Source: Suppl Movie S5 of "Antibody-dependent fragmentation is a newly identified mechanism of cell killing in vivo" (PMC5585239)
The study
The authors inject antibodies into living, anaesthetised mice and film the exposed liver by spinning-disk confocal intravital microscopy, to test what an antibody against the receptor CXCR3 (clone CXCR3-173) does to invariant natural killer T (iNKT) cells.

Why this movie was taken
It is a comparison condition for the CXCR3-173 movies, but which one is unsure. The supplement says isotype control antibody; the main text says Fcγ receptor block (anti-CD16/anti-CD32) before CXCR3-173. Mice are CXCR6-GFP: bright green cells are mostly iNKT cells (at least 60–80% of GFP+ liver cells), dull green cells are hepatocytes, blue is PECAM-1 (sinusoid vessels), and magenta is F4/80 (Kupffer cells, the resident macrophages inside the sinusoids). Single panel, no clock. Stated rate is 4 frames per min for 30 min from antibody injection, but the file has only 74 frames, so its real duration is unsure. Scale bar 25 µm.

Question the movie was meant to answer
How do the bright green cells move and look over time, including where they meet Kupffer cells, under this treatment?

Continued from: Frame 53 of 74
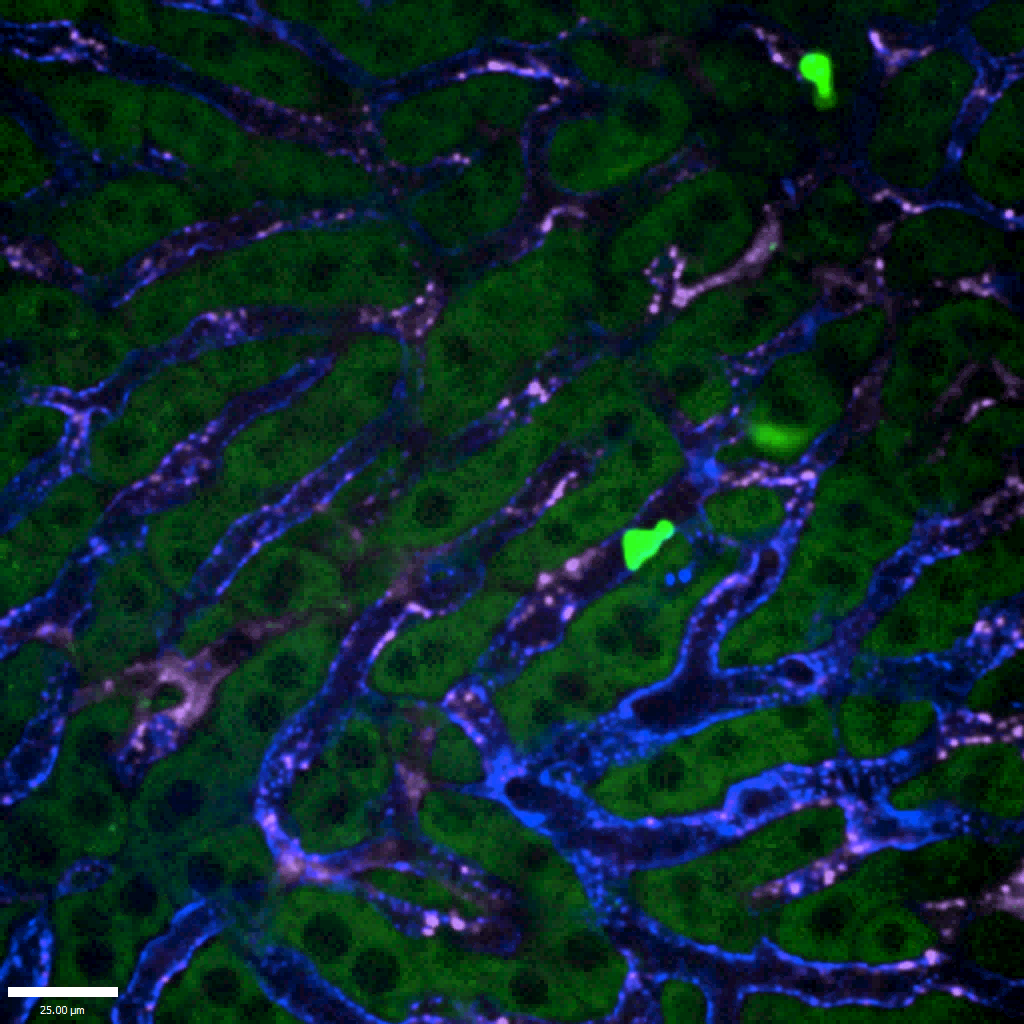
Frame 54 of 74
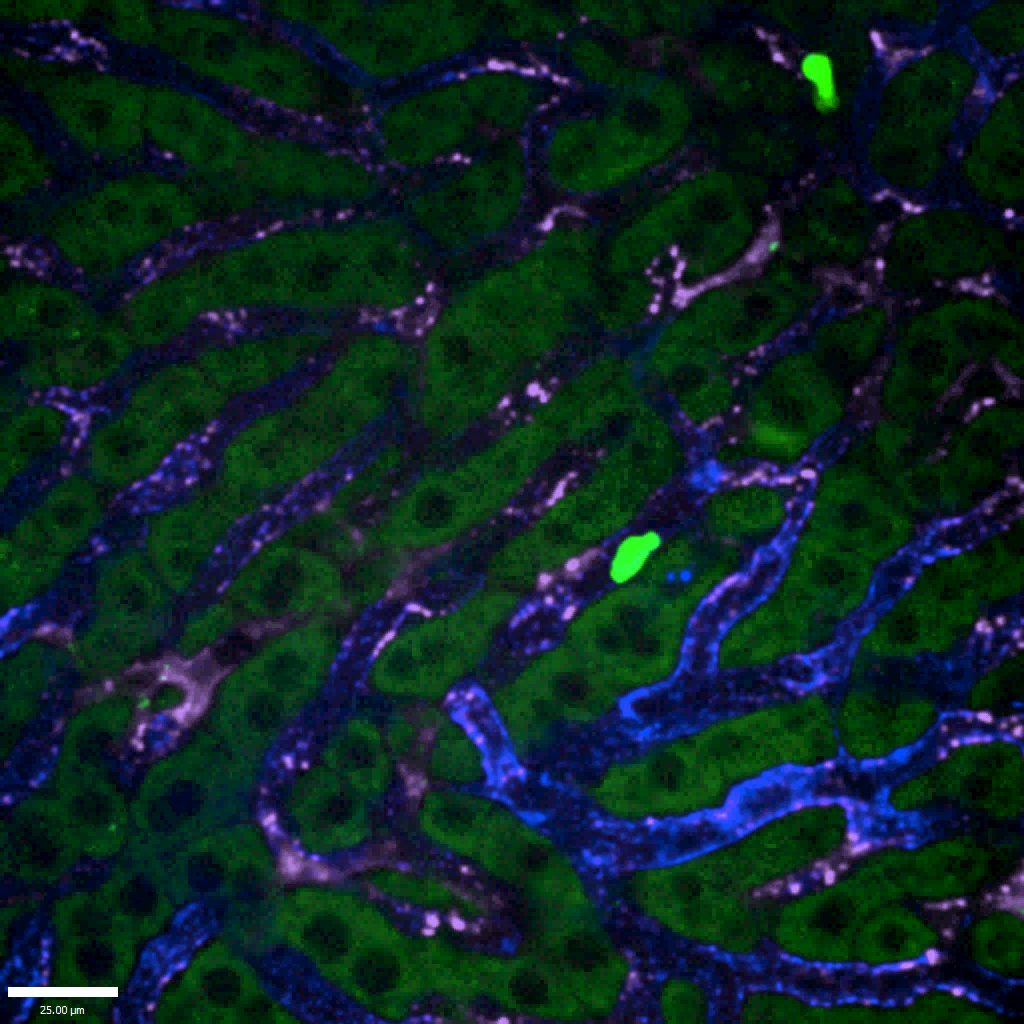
The GFP-bright cell in the neighbouring sinusoid keeps crawling toward the F4/80 signal ahead, with its front and rear now advancing together. Both ends move about 4 µm over roughly 15–25 s, and the broad front narrows into a tapered oval while the small rear knob persists. This fits a polarised lymphocyte whose actin-driven front and myosin-driven rear are coupled, and roughly 10–16 µm/min is a crawling pace, not blood-borne transit. The gap to the macrophage signal shrinks to about 2–4 µm, without slowing or clear contact; the cell could still slip past along the opposite wall.

The cell beside the distant Kupffer cell process stays put with little shape change, so it remains adherent, but one interval cannot show arrest. The dim neighbour fades in place as PECAM-1 loses its open lumens, which fits a depth shift. The GFP spots on the first Kupffer cell, now ring-shaped in outline, brighten at their old sites, so they are lasting granules drifting through focus rather than a process arriving; engulfed material or autofluorescence remain the options.

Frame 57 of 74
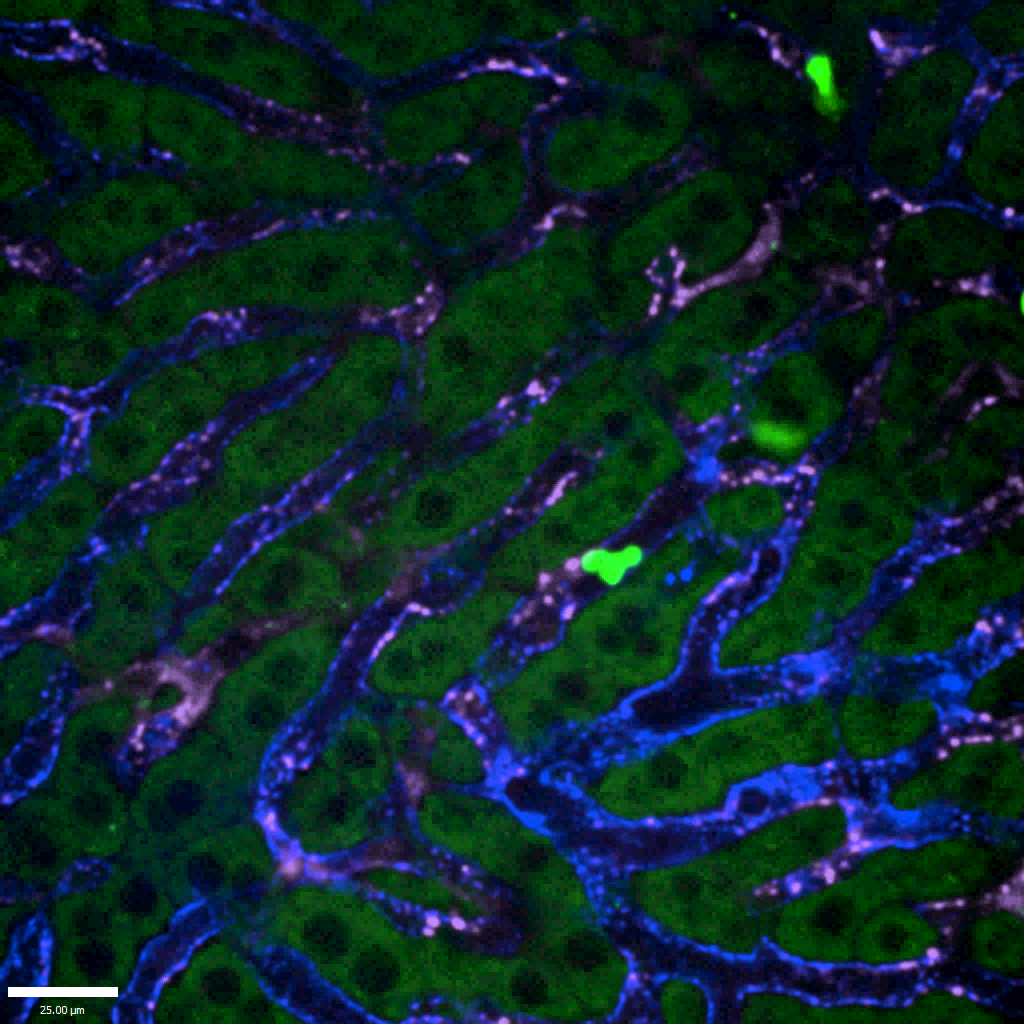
The GFP-bright cell in the neighbouring sinusoid slows and splits its front as it reaches the F4/80 signal ahead, so a new Kupffer cell encounter is probably beginning. Its front first broadens, then forks. One lobe stays near the sinusoid's side wall, while the other extends about 6 µm until its tip overlaps the edge of the F4/80 signal. The rear knob keeps following, so the centre still moves about 5 µm, but over roughly 45–75 s that is less than half its previous pace. Competing actin protrusions probably let it probe the macrophage while choosing a path; a narrowing of the lumen could also slow it. It is not rounded or fixed, so this is not yet arrest.

The cell beside the distant Kupffer cell process stays anchored, while its body narrows and its tail dims. The GFP spots on the first Kupffer cell weaken again without moving, as granules near the edge of focus would. The dim neighbour again brightens with clearer PECAM-1 lumens, consistent with a depth shift.

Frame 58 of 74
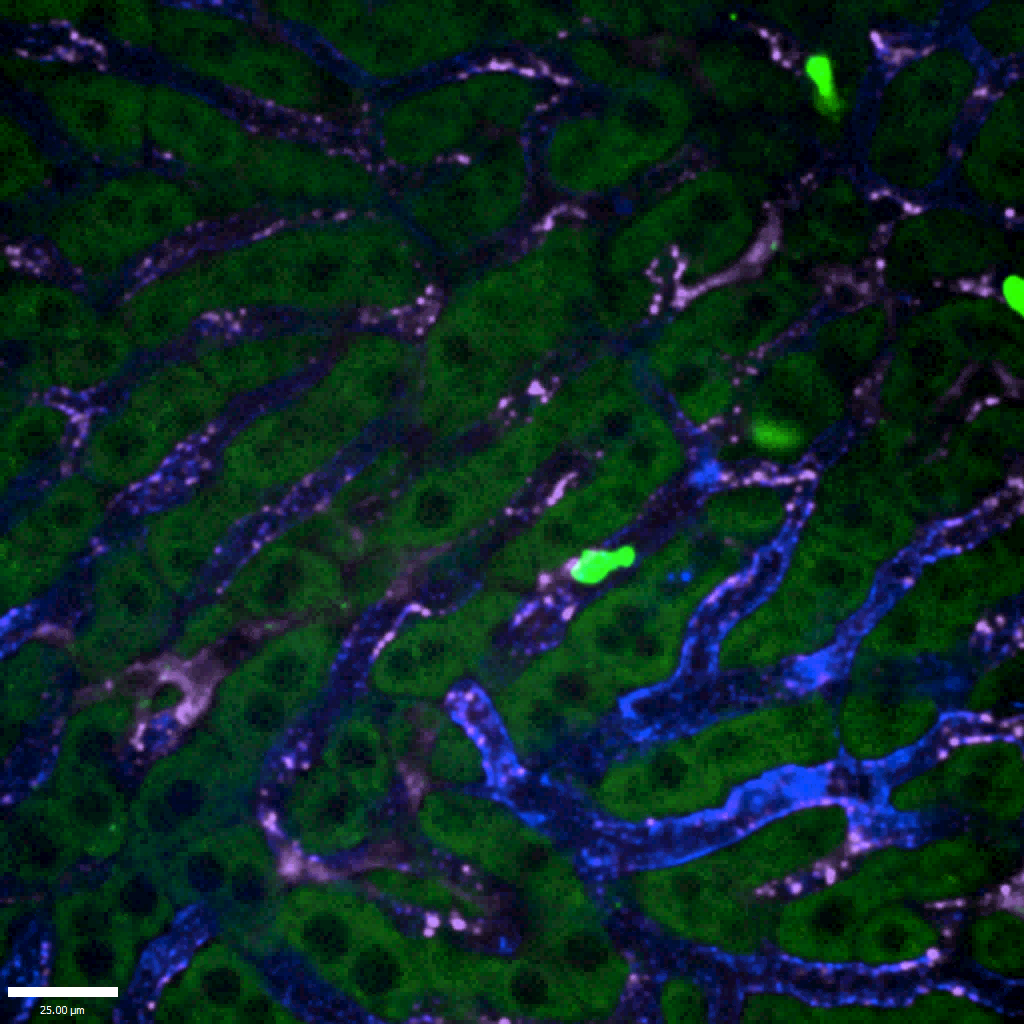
The GFP-bright cell at the Kupffer cell resolves its forked front and commits to one direction, toward the F4/80 signal. The lobe along the sinusoid's side wall is drawn in, while the other fills into a single broad front that advances about 2 µm and overlaps more of the macrophage signal. The rear knob follows by 1–2 µm, so over roughly 15–25 s the cell keeps moving. One actin protrusion has probably outcompeted the other, with contraction gathering the losing lobe into the body. This strengthens the case for contact, but the cell remains polarised, so arrest is not supported yet.

A second GFP-bright cell, barely visible before, pushes about 4–5 µm into view beside another F4/80-positive process. It is probably crawling in, though whether it is the outer cell returning cannot be told.

The cell beside the distant Kupffer cell process holds its place and shape, continuing its prolonged adherence. The dim neighbour weakens again as PECAM-1 lumens close, consistent with a depth shift.

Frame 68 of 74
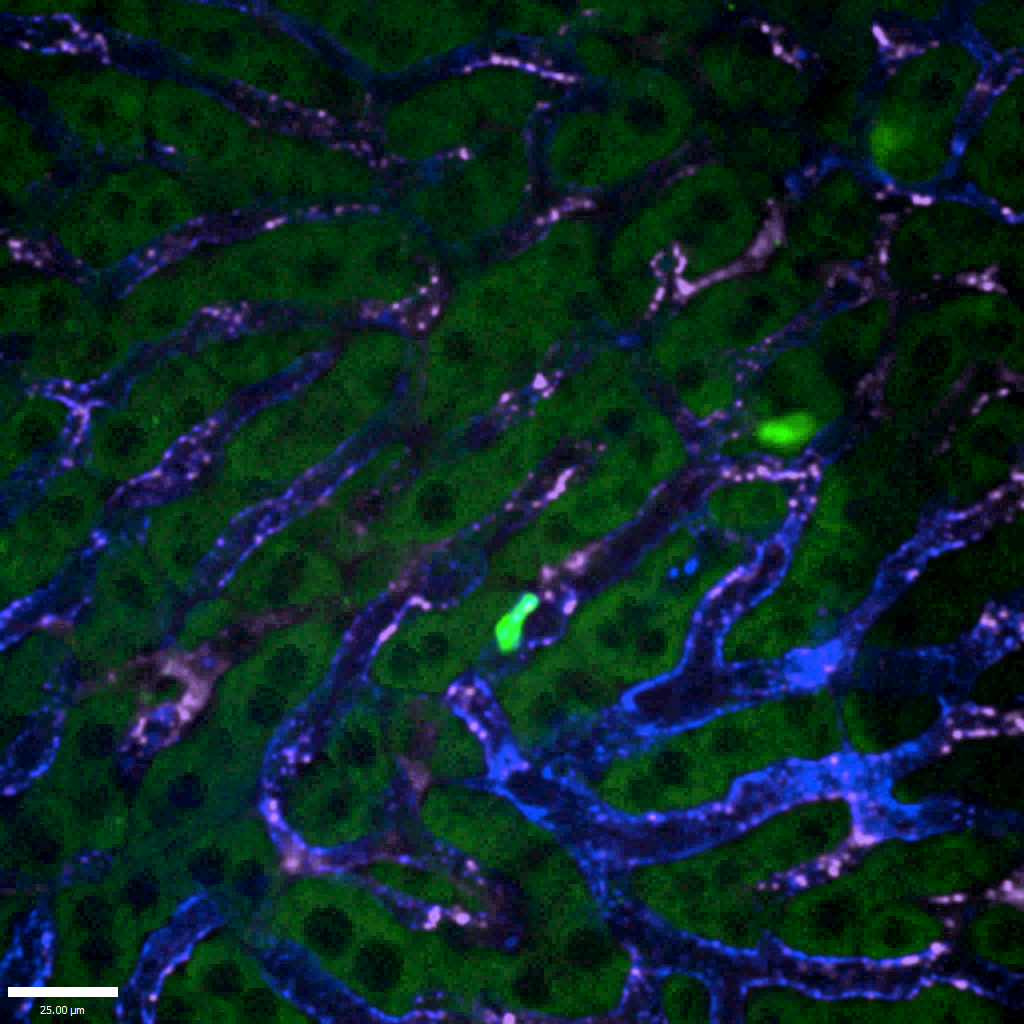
The GFP-bright cell meeting the Kupffer cell in the neighbouring sinusoid crawls past it, making this another passing encounter. It first draws its rear knob into a compact body over the F4/80 signal, slowing only mildly, then lengthens beside the macrophage and leaves with a narrow, waisted tail. Its centre travels about 24 µm over roughly 2.5–4 min, while the F4/80-positive structure stays in place. Rear contraction followed by renewed protrusion probably drives the cell around the obstacle, so contact has not triggered a lasting stop.

The cell long adherent beside the distant Kupffer cell process also departs, moving about 20 µm as its GFP dims and broadens, then remaining as a faint patch. It has probably crawled deeper, so its earlier pause was reversible. The cell at the field edge enters briefly, narrows and vanishes, through depth or back out of view. The dim neighbour holds its place, still fluctuating in brightness.

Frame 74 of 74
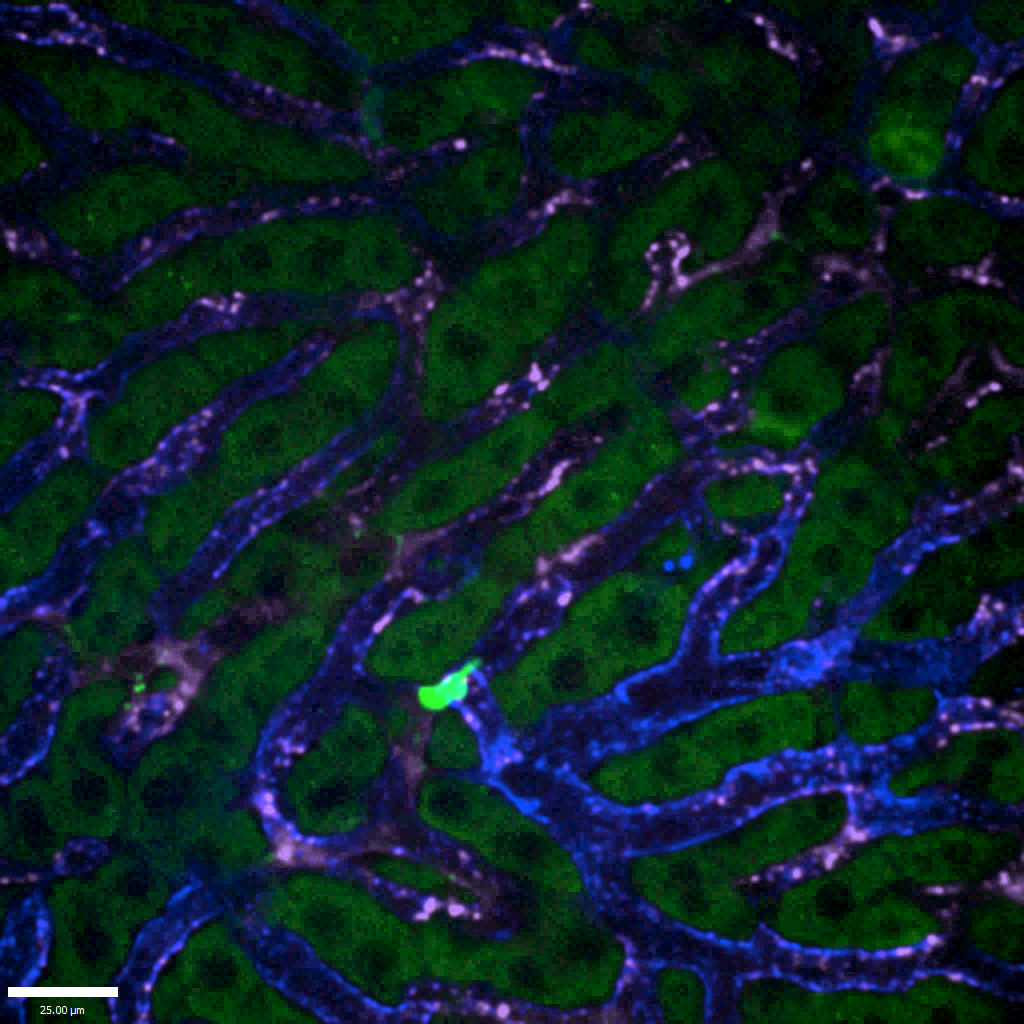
The remaining GFP-bright cell is still patrolling as the recording ends, so its latest Kupffer cell encounter left no lasting stop. It travels about 22 µm over roughly 1.5–2.5 min, first at its earlier pace and then almost twice as fast, about 5 µm in each of the last two intervals. Its front swells while the rear narrows to a thin tail, then the body fills out and lengthens, as expected if actin protrusion alternates with rear contraction. At the end of the PECAM-1-rich side branch, its broad front bends away toward a gap leading to faint F4/80 signal. It is probably choosing a path at a junction, and another macrophage contact may be starting.

The dim neighbour fades to a crescent, and the cell that went deep leaves only a broader, fainter patch, so both are probably out of the plane. The GFP spots on the first Kupffer cell brighten again at their old sites, favouring older engulfed material or autofluorescence. In the last frame alone, a faint elongated profile shows in the sinusoid that held the elongated cell at the start; it could be that cell seen from another depth or a new one passing.

Under this comparison condition, the trackable cells show mobile, passing contacts, though few were followed and the treatment remains uncertain.

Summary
Liver sinusoids carry slow blood past Kupffer cells anchored in the lumen, while lymphocytes crawl along the walls. The well-tracked GFP-bright cells, probably mostly iNKT cells, did this here, though some cells never moved sideways. Times run from 4 frames/min to 74 frames spread over 30 min.

Until about 4–7 min, the cells followed mainly reshaped in place, two of them pressed together and one on a Kupffer cell. The latter then crawled off by 6–10 min. The pair separated in opposite directions by 9–15 min. One member crossed a Kupffer cell arm and left the field by 12–19 min. The other used a side branch to enter a neighbouring sinusoid, passed another macrophage by 17–27 min, and was still crawling at the end, averaging about 7–12 µm/min from frame 47. Broad fronts and narrow tails fit actin protrusion coupled to rear contraction. Kupffer cells kept their positions, but their F4/80 signal faded by roughly 40% and broke into dots, so late contacts are harder to judge; bleaching, antibody uptake or focus drift could cause this.

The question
The movie answers it partly. The well-tracked GFP-bright cells stayed motile and polarised, changing between compact, stretched and tailed shapes. Contacts with Kupffer cells ranged from several minutes (frames 1–25) to brief crossings (42–48, 57–68), and each tracked contact ended with the cell moving away. One cell paused beside a distant macrophage process, then left (51–68). None of these cells showed lasting arrest, and none left a visible bright piece on a macrophage. In the paper's CXCR3-173 movies (S3, S4), by contrast, bright rounded GFP pieces remain on or beside Kupffer cells after cells move on.

The limits are that few cells were followed, GFP does not prove iNKT identity, small or out-of-plane fragments could be missed, and contact is inferred from overlap in one plane. Because the treatment is uncertain, the difference cannot be assigned to an isotype control or to Fcγ receptor block.

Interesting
1. Two GFP-bright cells met, stayed pressed together, then left in opposite directions (frames 1–38). Their joined outline stayed above one cell's area, and the parted cells matched it. This could be contact-triggered repolarisation, or chance at a junction. Confidence is high for the separation, low for the cause. Test: track many collisions in 3D against simulated random encounters.

2. Tiny GFP spots (about 1–3 µm²) sit at fixed sites on the first Kupffer cell, one visible by frame 6, well before the crawling cell left, and fade in and out to the end. Similar spots lie on other Kupffer cells. Autofluorescent granules or older debris therefore fit better than fragments of this cell. Confidence is moderate. Test: spectral imaging and GFP-negative mice.

3. Some cells may be sedentary. The dim neighbour stays in one place throughout, and the isolated cell that faded early reappeared at the same site (24–25). The neighbour brightens when the nearby pair dims (1–30), which fits shifts in imaged depth. The elongated cell of frame 1 is less clear: profiles of varying shape flash in its sinusoid (32–33, 38–39, 42–43, 74), which could be one cell at the edge of focus or passing cells. These could be resting iNKT cells or other CXCR6-positive lymphocytes. Confidence is moderate for the first two, low for the last. Test: z-stacks, then CD1d-tetramer staining of the same cells.

